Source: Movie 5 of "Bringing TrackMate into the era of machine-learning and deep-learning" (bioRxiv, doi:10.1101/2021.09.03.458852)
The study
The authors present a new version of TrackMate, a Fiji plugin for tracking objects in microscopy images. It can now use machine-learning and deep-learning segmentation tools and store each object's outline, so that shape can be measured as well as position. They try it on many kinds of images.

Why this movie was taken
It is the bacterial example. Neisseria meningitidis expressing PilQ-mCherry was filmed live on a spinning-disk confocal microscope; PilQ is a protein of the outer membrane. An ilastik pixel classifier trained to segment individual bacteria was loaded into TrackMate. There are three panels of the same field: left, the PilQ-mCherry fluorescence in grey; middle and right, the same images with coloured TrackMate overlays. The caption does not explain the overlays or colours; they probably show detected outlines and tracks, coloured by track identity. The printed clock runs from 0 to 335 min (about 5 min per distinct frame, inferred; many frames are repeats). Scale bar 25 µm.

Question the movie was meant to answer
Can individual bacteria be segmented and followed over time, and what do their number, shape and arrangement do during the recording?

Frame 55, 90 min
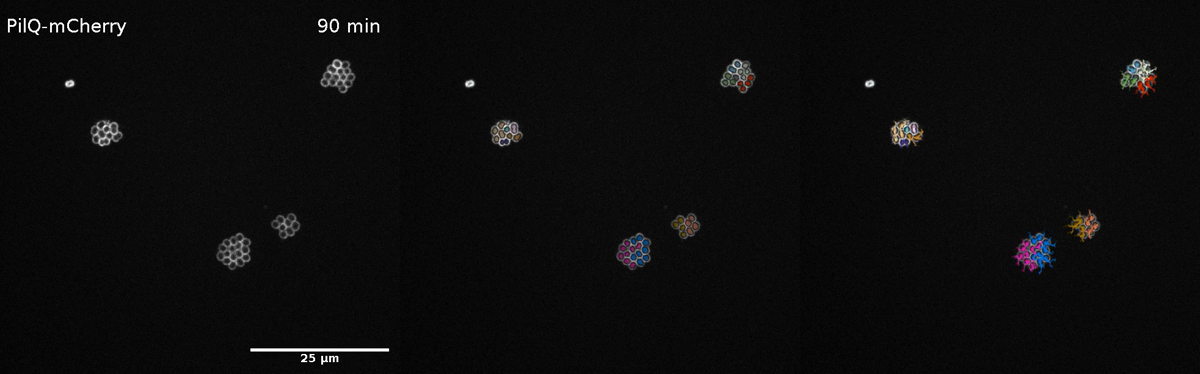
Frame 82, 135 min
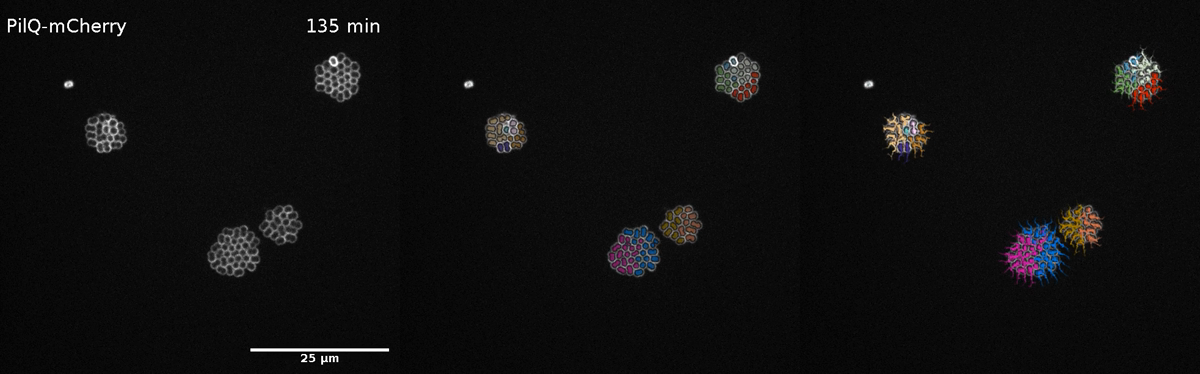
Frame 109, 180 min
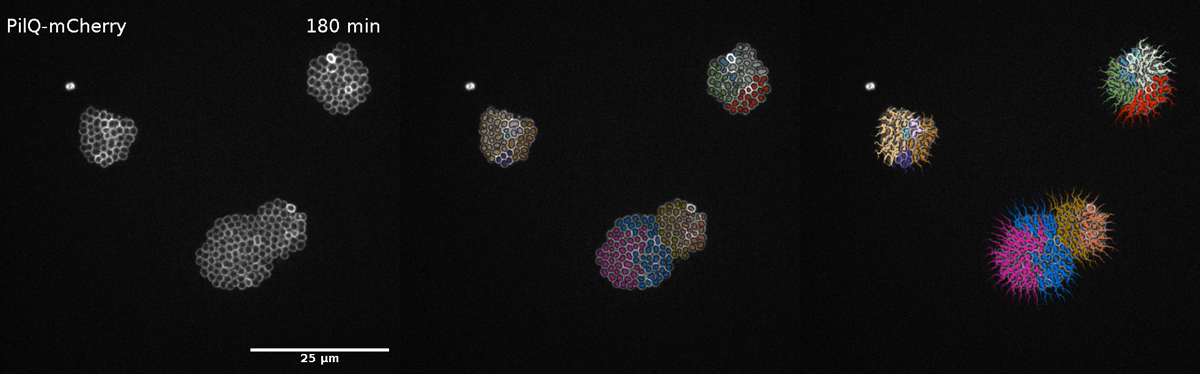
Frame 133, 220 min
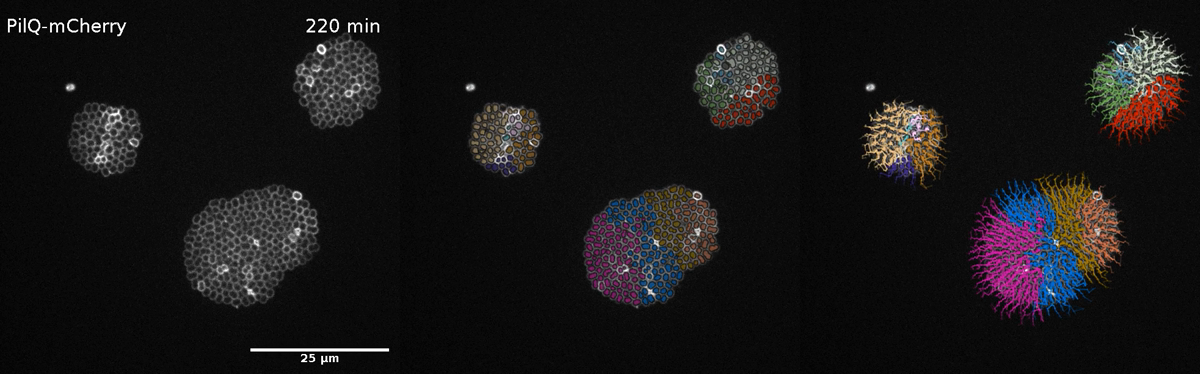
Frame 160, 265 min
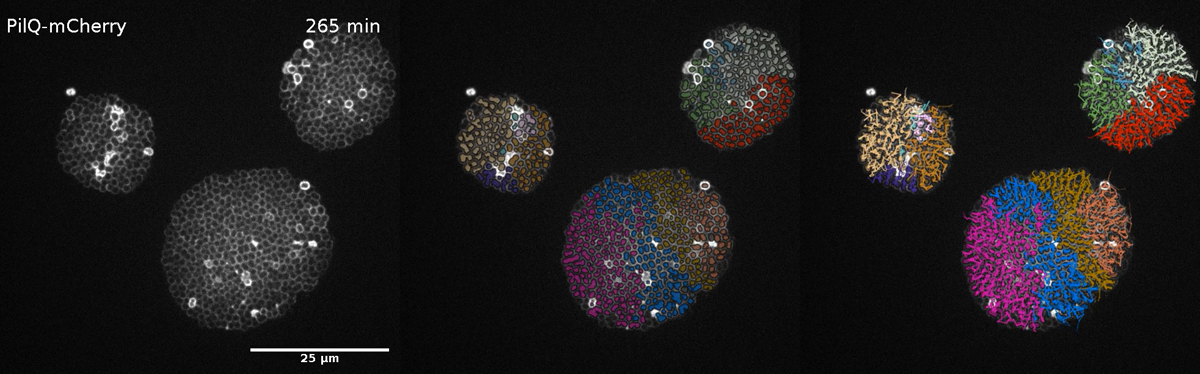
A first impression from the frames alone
Single cells brighten in PilQ, stop dividing and in some cases later collapse. A cell in the uppermost colony gains a strong PilQ rim from about 90 min and stays single while its neighbours multiply. Another does so in the late-starting colony from about 145 min and turns compact only between 325 and 335 min, whereas several interior bright cells collapse within about 20-40 min. Continued outer-membrane insertion without sharing between daughters could explain the brightening. The variable delay suggests an arrested state distinct from death. Misassembled PilQ secretin damaging the envelope is one speculative cause.

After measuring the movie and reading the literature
Two arrested bacteria go on gaining PilQ
In growing meningococcal colonies, two of two edge cells that could be followed cleanly stopped dividing, gained PilQ-mCherry on an almost constant outline for about 1.5 and 2-3 hours, and later collapsed, whereas one isolated cell that never divided gained none and looked brighter only because it shrank.

A growing bacterium shares its envelope proteins with its daughters. This movie shows two cells that drop out of that cycle but keep their envelope. Tests of viability, new synthesis and cause cannot be run on it, so those points stay open.

Two edge cells in different colonies could be followed cleanly. A, in the top colony, separates from its sister at about 45-50 min looking ordinary; B, in the late-starting colony, at about 110-115 min. Neither divides again (2 of 2).

Do they gain PilQ or only shrink? My first slopes were inflated by a change of centring and are withdrawn. With one rule throughout, A rises 1.8-fold between 60 and 135 min (90.2 +/- 10.5 units/min) and B 3.4-fold between 120 and 240 min (104.3 +/- 8.7 over the first hour), at constant perimeter; plain disc totals give 93 and 100. An ordinary cell should make about 89 near A and 60-75 near B (inference). Production at the ordinary rate, without sharing, explains A; B is somewhat above it.

Three results limit the claim. A shows no rise after about 150 min, where its rim is partly clipped, so its gain is shown for about 1.5 hours only. The isolated cell at upper left, which also never divides, gains nothing (0.09 +/- 1.37 units/min over 200 min) and brightens only by shrinking. Non-division alone is therefore not enough. And of two interior cells measured, one brightens and contracts within about 30 min, with late brightening from concentration, while the other stays a bright ring from about 180 to 335 min with no sustained rise. These should not be pooled as one state.

Ordinary edge cells also dim by about half or more through the movie in the top colony, which exaggerates the contrast by eye.

Both A and B finally collapse: A at about 265-270 min, which the first reader missed, and B at 335 min. Visible collapse follows the last division by about 215-220 min in both.

Why they stop is unknown. Both start at ordinary PilQ brightness, so visible excess follows the last division; overload or misassembly as the cause is untested. Inducer was in the pad, so continued expression is partly engineered. Maturing mCherry may supply part of A's rise.

Fig. 2d shows such cells without comment or intensity plot; the text, supplement passages and manual add nothing. The nearest opened paper, PMC2377270, uses marker dilution to expose non-dividing bacteria, which keep their signal. What is left is two individually followed meningococci that gain an outer-membrane protein while arrested: a new case of a known kind.

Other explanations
(1) Shrinkage only: rejected for A and B by constant perimeter and rising total; correct for I (1 of 1) and for the final compaction of the lower interior cell. (2) Tilt, defocus or display change: about 5% as main cause; the rise lasts over an hour, and neighbours and I do not share it. Colony sharpness falls steadily (1.09 to 0.47), so it is not excluded as a contributor. (3) Maturation of mCherry made before arrest: now more serious for A, whose gain is only 1.8-fold over 75 min, about 25% as a substantial part; hard to stretch to B's 3.4-fold over 2 h. (4) PilQ overload or misassembly causing arrest: about 10-15%; 2 of 2 cells start with ordinary brightness, so visible excess follows the last division. Invisible misassembly is untested. (5) Sporadic damage, light stress or Neisseria autolysis upstream of the arrest: about 60%, untested. (6) Reversible dormancy: below 10%; 0 of 2 resumed division and 2 of 2 collapsed.

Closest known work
Nearest, opened: PMC2377270, GFP dilution in E. coli: dividing cells dim, non-dividing cells keep their GFP. Same logic; there the inducer is removed so arrested cells stay constant, the reporter is cytoplasmic, and reading is by flow cytometry. Left as new: 2 meningococci followed individually with the inducer present, gaining an outer-membrane secretin on a constant outline and then collapsing. PMC9847958 (opened): N. gonorrhoeae colonies, heterogeneous membrane potential, more dead cells inside the hyperpolarised shell; no PilQ, and A and B are at the margin. PMC11263347 (opened): non-dividing and dividing E. coli coexist under flow; no accumulation in the passages read. PMC6224386 (opened): pilE-reporter heterogeneity in gonococcal microcolonies. PMC11798529 (not opened): Neisseria autolysis in stationary phase. PMC8291646 (not opened): reporter for slow dividers.

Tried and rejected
The first integrated slopes were withdrawn as inflated by a centring change and replaced by a check. The first rim tracker lost A after about 240 min and B after 210 and mis-traced the shrunken isolated cell. Two scripts failed. Automatic segmentation included text and fragments; raw counts not used. The bright-object tracker mixed puncta, clusters and a lineage seam, so no arrested fraction is given. Whether bright seam cells in the left colony divide was undecidable. Focus could not be separated from crowding. Searches found no report of PilQ-mCherry arrest.

